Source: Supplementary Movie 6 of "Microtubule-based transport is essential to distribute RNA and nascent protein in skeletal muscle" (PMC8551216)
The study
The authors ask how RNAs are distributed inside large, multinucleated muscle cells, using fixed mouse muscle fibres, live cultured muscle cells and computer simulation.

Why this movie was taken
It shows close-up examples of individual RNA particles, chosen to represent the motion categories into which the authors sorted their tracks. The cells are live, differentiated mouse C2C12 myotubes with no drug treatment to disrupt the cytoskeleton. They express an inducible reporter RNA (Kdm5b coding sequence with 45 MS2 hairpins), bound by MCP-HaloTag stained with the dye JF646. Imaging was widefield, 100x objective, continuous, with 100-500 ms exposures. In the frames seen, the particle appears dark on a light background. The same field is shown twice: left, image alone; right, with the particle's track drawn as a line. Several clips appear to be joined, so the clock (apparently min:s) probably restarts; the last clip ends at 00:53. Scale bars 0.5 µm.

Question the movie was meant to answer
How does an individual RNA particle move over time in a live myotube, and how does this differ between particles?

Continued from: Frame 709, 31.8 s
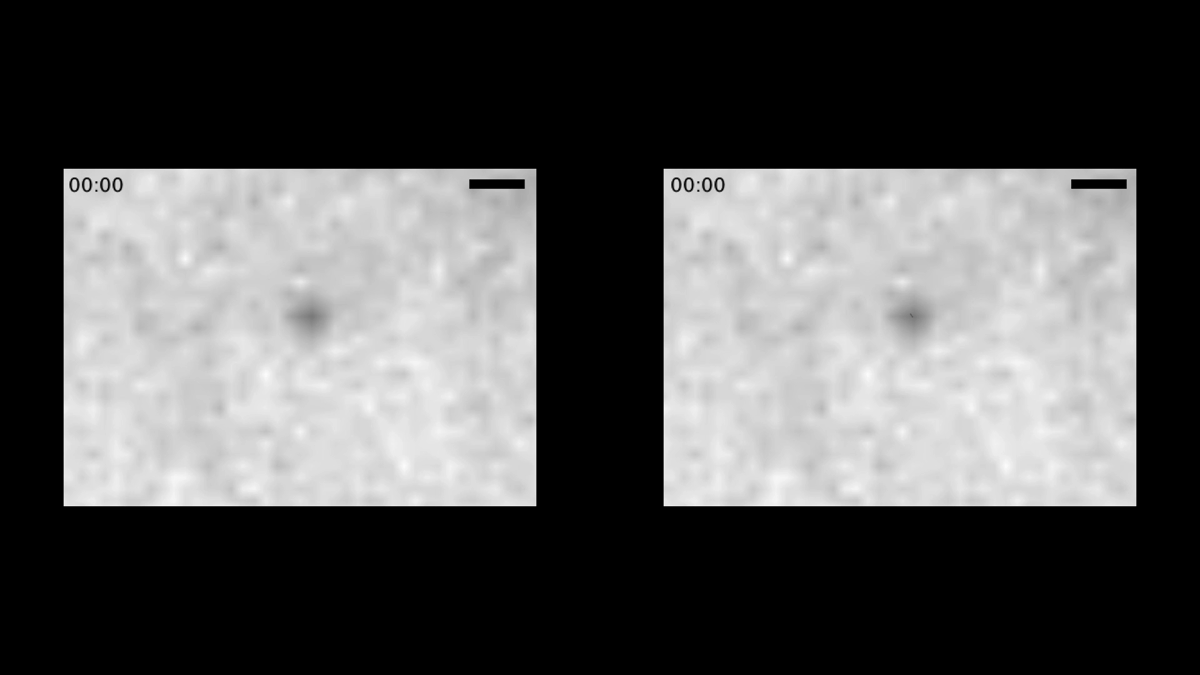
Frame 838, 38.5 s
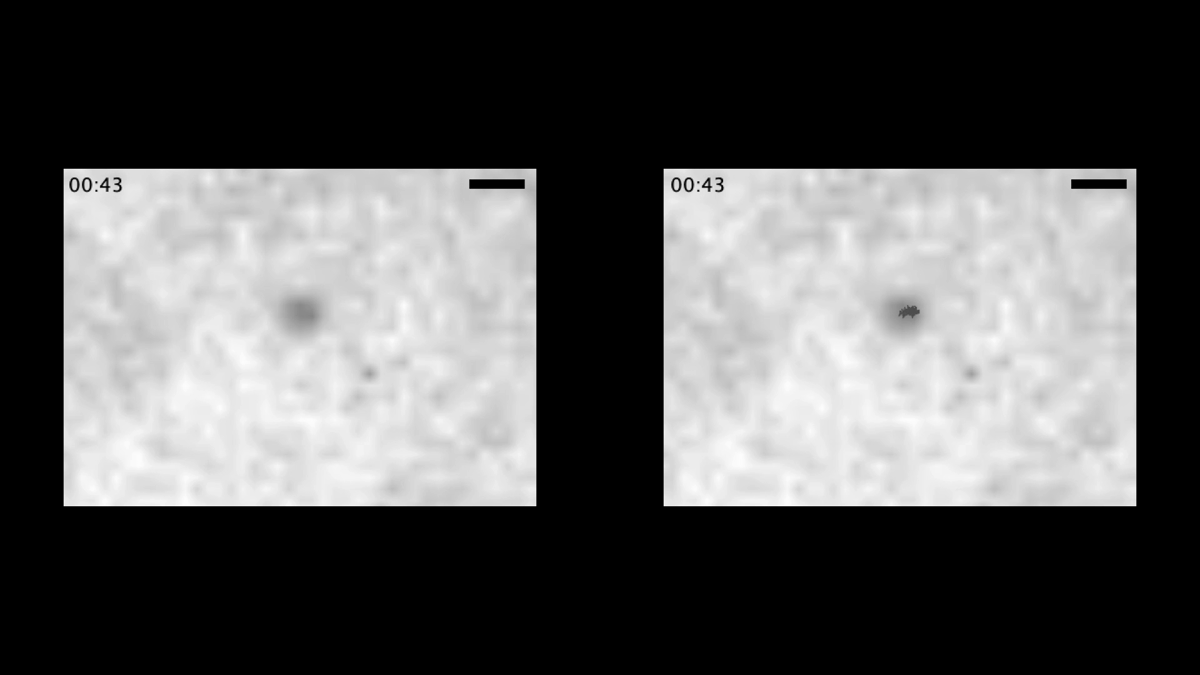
The third RNA particle stays almost where it began, consistent with being held rather than merely diffusing slowly. After 43 s its track fills a patch only about 0.2 by 0.1 µm, smaller than its own blurred spot and about half as wide as the first particle's resting patch. Free diffusion at even 0.001 µm²/s should have carried it about 0.4 µm, so its effective mobility is probably nearer 0.0001 µm²/s. Bulk alone would hardly slow an mRNP that much; a tether to cytoskeleton or ER, or a tight cage, is likelier.

For the first 34 s or so it only jitters by about 0.02 µm around one point, little more than tracking error. Its resting point then shifts by roughly 0.09 µm along one axis by 00:42. This could be a yielding anchor, a hop within a cage or very slow diffusion, so the levelling-off test remains unresolved. The reporter spot persists throughout, so the RNA stays present and near focus. The particle lies in the same myotube as the first one, and that cell hardly drifts, but this cannot exclude drift in the crawling particle's clip.

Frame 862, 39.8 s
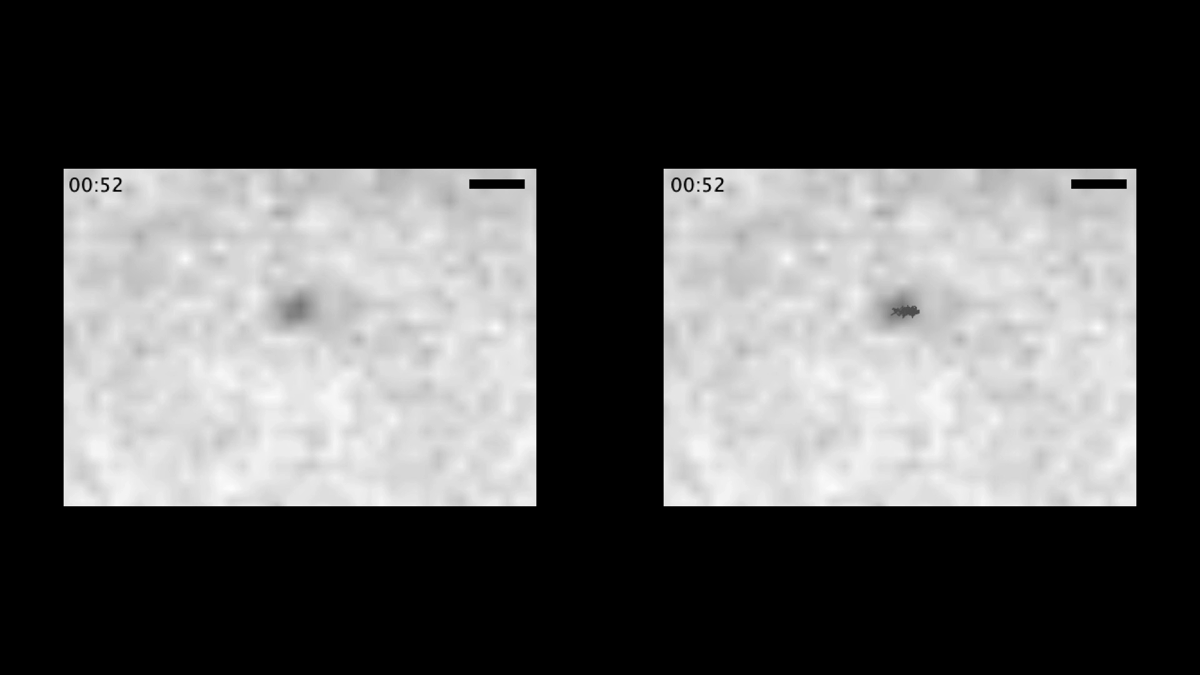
The third RNA particle is still held, but its resting point keeps creeping along one axis. Between 00:43 and about 00:49 its spot shifts by a further 0.07 µm or so in the same direction as before, then stays near the new position to 00:52. The explored patch lengthens from about 0.2 to 0.28 µm while remaining only about 0.1 µm across, so it has not yet levelled off in the long direction.

Free diffusion should spread the particle equally in all directions, so this elongation hints at a yielding tether, an elongated gap between filaments, or an anchor that is itself moving. In total the particle has crept about 0.15 µm since 00:34, several times its tracking error, and the authors' wider view of this myotube shows the same creep while neighbouring particles shift by a median of less than 0.05 µm. Drift of the whole myotube therefore cannot account for it. It is still far too small and brief to suggest sustained motor transport.

The reporter spot dims around 00:50 and recovers by 00:52, so the RNA persists; the dip is probably noise or defocus.

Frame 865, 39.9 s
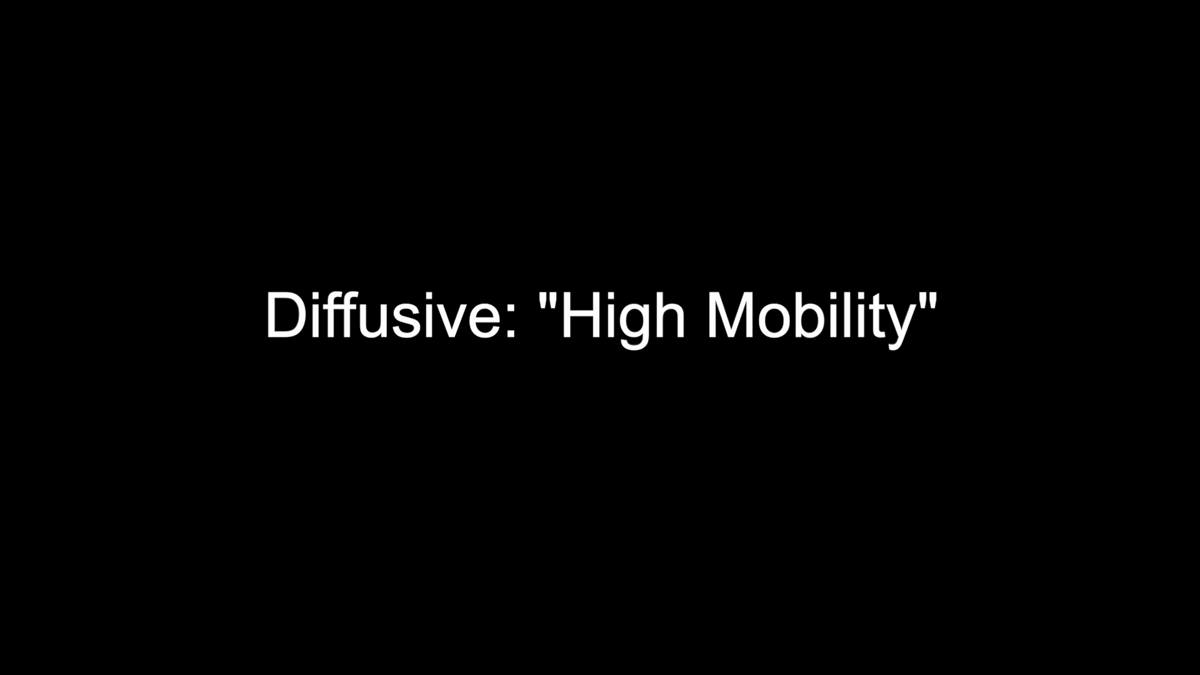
The third RNA particle ends its record at 00:52 still held, its reporter spot clear and sitting at one end of the short patch, where it had shifted a few seconds earlier. It has moved less than its own blurred width in nearly a minute, so tethering or tight caging remains likelier than free but slow diffusion. Whether the patch would have levelled off stays unresolved.

The movie now turns to particles classed as diffusive with "high mobility", with none shown yet. All these particles carry the same reporter sequence, so differences between them probably reflect bound proteins, ribosome load, attachments or local crowding. Free diffusion at 0.01-0.1 µm²/s would carry an RNA roughly 1.4-4.5 µm in 50 s, far enough to overlap the motor-like paths. The distinguishing feature should therefore be shape: frequent turns and reversals spreading along both axes, rather than a narrow, one-way corridor.

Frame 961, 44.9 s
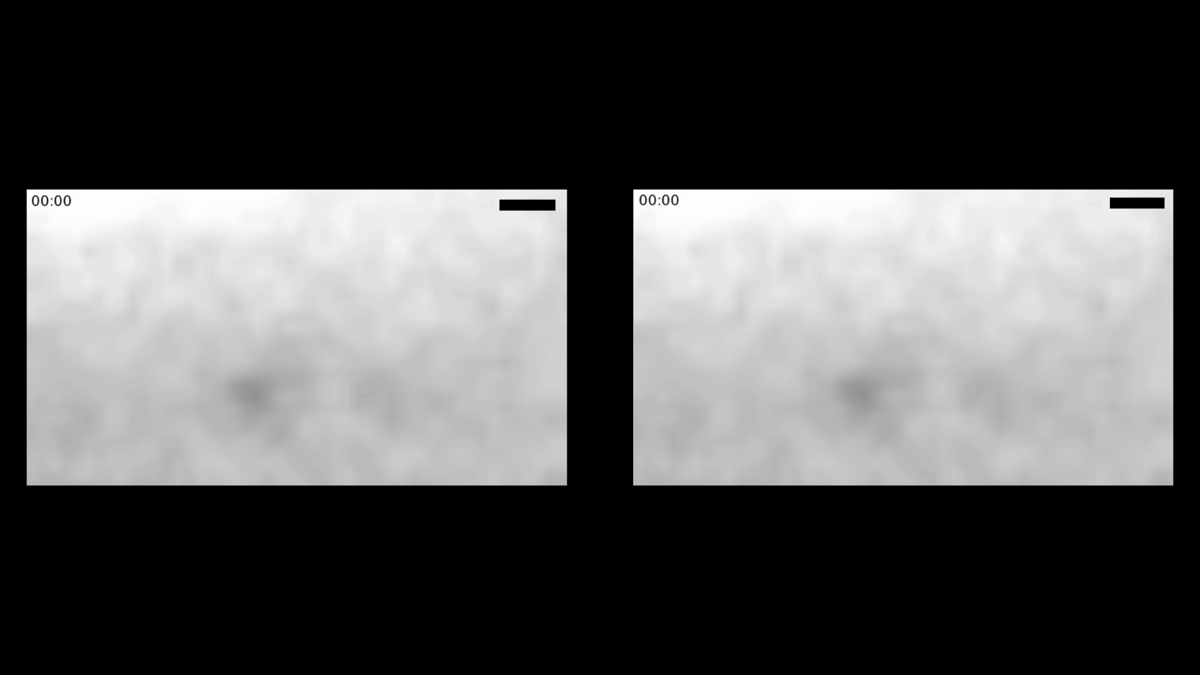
A fourth RNA particle now appears at 00:00 of a new clip, presumably the "high mobility" example. It is a faint, uneven spot about 0.4-0.5 µm across in a stretch of cytoplasm roughly 5 µm wide, with no track yet, so its motion is still unknown. Its soft outline contrasts with the compact, held third particle and would fit movement during the exposure, but the crawling particle looked just as diffuse, so defocus or weak JF646 signal explains it equally well.

A fainter patch lies about 1.2 µm away. It could be a second, out-of-focus RNA or just noise, and it matters because a tracker that jumped to it would create a false long step.

A freely diffusing RNA should also wander in depth. At 0.1 µm²/s it would probably leave the thin focal layer within several seconds, so a long record would favour slower diffusion or partial confinement.

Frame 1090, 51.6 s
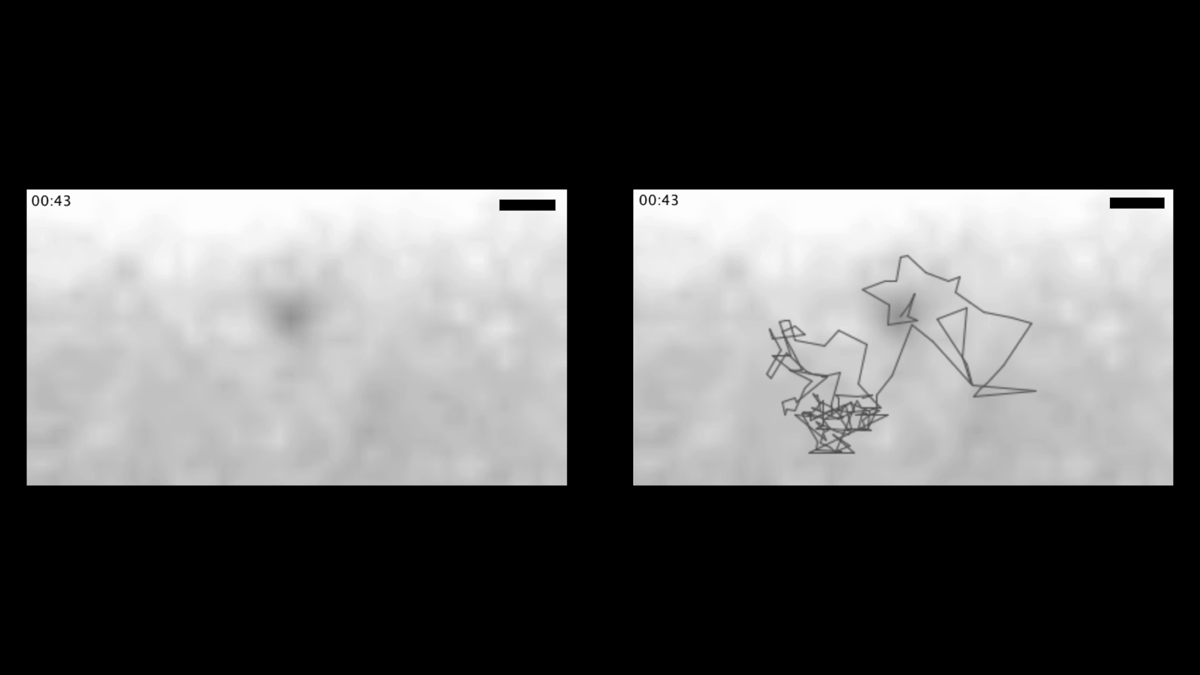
The fourth RNA particle wanders in both directions with frequent turns and reversals, as expected for diffusion rather than guided transport. For about 15 s it retraces a patch roughly 0.7 µm across. It then moves about 0.9 µm away by 00:25, and returns to the old patch within about 2 s, by 00:28. From 00:34 it leaves for good, looping outward and back over the next 9 s. The whole path spans about 2.4 by 1.8 µm, yet the spot at 00:43 lies only about 0.8 µm from its start. The third particle stayed within a patch a tenth as wide, so this RNA is probably untethered, perhaps caged briefly in pockets of crowded cytoplasm that it can leave.

Displacements suggest roughly 0.005 µm²/s early, when they level off as in a cage, and about 0.04-0.05 µm²/s after 00:34. The spot blurs and nearly vanishes at 00:29 and again around 00:35-00:37, probably by drifting out of focus. The faint neighbouring patch holds its place throughout, including while the bright particle is elsewhere, so it is a second, nearly immobile RNA and not noise. The particle that reappears after the gaps is as bright as before and far brighter than this neighbour, so the track has not been handed over to it, although one or two sharp corners drawn during the blur may have touched it.

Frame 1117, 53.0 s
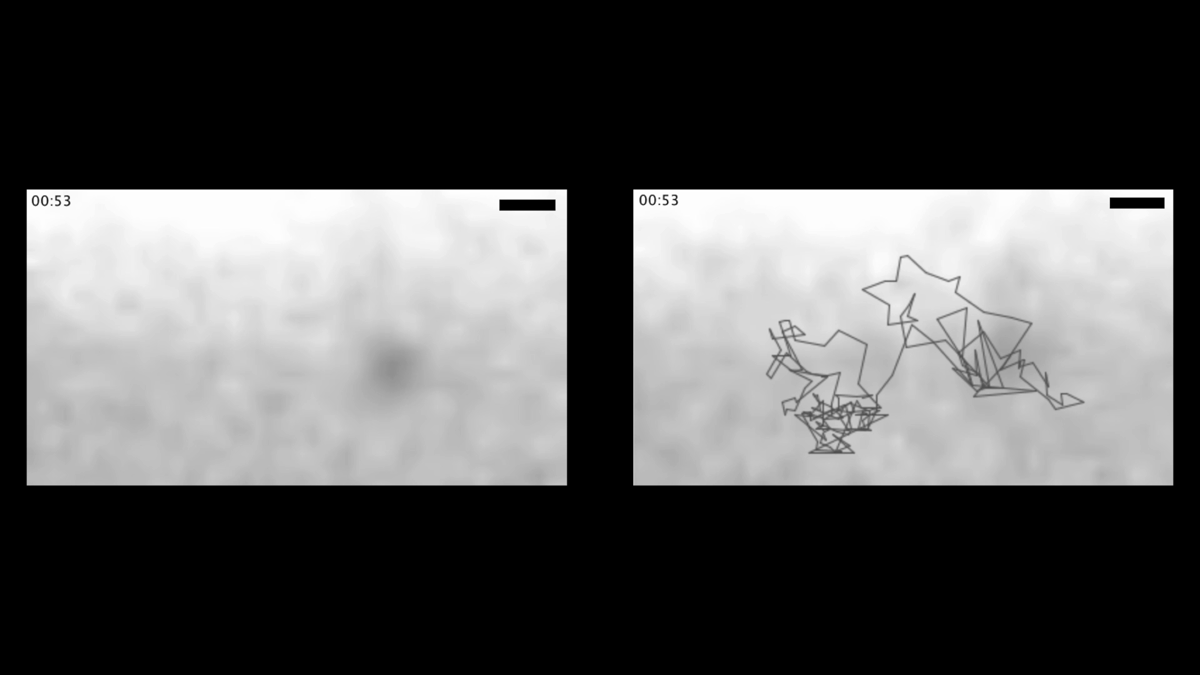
The fourth RNA particle keeps wandering and changing direction, as a diffusing, untethered RNA would. Its spot shifts nearly 1 µm between 00:43 and 00:45, jitters locally around 00:46, moves outward to 00:51, then backtracks about 0.6 µm by 00:53. Either motion alone could look motor-driven, but the early reversal argues against a sustained run; opposing motors remain possible.

Displacements still suggest roughly 0.04-0.05 µm²/s, somewhat below the 0.1-0.4 µm²/s measured for β-actin mRNA in fibroblasts (PMC4764586), and the path now spans about 2.8 by 1.8 µm. The moving spot is clear throughout most of this interval, and the faint immobile neighbour can still be seen beside it, so the mobility is that of one particle. The smeared signal at 00:45 fits motion during exposure or defocus, so the zigzags there probably include tracking error.

Across these four examples, the same reporter RNA runs and stops, creeps along a corridor, stays held or wanders. The differences probably reflect attachment and local crowding rather than sequence.

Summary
A myotube must spread RNA from its many nuclei through cytoplasm packed with filaments and organelles. Exported mRNA travels as a bulky protein-RNA particle that can diffuse, be held or be carried. Four particles of the same reporter RNA behaved differently here.

The first (movie 0-8 s) jittered, ran about 1.9 µm nearly straight in 3 s (clip time 00:06-00:09, about 0.7 µm/s), then stayed within about 0.4-0.5 µm until 00:52. A motor probably carried it before it became caged or tethered. The second (13-27 s) crept about 4.2 µm along a narrow corridor in 88 s, pausing and resuming in the same direction. The third (32-40 s) stayed within about 0.28 by 0.1 µm for 52 s, so it was probably held. The fourth (45-53 s) lingered in one patch, then wandered over about 2.8 by 1.8 µm with frequent reversals, as a diffusing, untethered RNA would.

Motors, filaments and tethers were not labelled, so these mechanisms are inferred.

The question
The movie answers this partly. It shows clearly that particles differ: one runs and stops (0.9-8.1 s), one creeps persistently (13.1-26.8 s), one is nearly immobile (31.8-39.8 s) and one wanders (44.9-53.0 s). The authors' labels, processive, crawling, low mobility and high mobility, fit these motions. The two directed examples differ more than tenfold in speed. Motion can also change within one particle, as in the first one's switch from run to confinement.

It does not show how common each behaviour is, because these are four chosen examples. Nor does it show the cause. The first and third particles lie in one myotube that hardly drifted, so drift explains neither; local flow could still contribute to the crawling. The fourth track passes a faint second RNA, but that one stays in place, so the wandering is not a lasting switch between particles. The third is called diffusive, but tethering fits at least as well.

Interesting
1. The first RNA runs at about 0.7 µm/s, a speed seen for mRNAs in directed motion elsewhere (0.5-1 µm/s, PMC7921559), then stops abruptly and does not restart. This could mean motor detachment followed by capture, perhaps a way to deposit RNA. Confidence is high for the switch, moderate for a motor and low for the capture. In a rough count from the authors' wider movies, net moves over 1 µm were rarer after nocodazole (1 of 141 tracks) than without it (19 of 395), which fits a need for microtubules. Image microtubules and ER alongside the RNA to see where runs end.

2. The crawling RNA averages only about 0.04-0.055 µm/s, more than tenfold slower than the first particle's run, yet resumes in the same direction after pauses and never backs up. It may use few motors or ride a slow organelle; in neurons, RNA granules hitchhike on lysosomes (PMC6890474). Confidence is moderate. Co-image mitochondria and lysosomes, add fixed landmarks to exclude local flow, and inhibit dynein or kinesin-1 separately.

3. The third RNA's resting point creeps about 0.15 µm along one axis after 00:34, while other particles in the same myotube shift by a median of under 0.05 µm. A yielding tether, a moving anchor or a gap between aligned filaments could cause this. Confidence is moderate that the creep is real, low for its cause. Compare creep direction with the myotube axis across many particles, and release ribosomes with puromycin, which frees β-actin mRNA in fibroblasts (PMC4764586), to test whether translation holds RNAs in place.

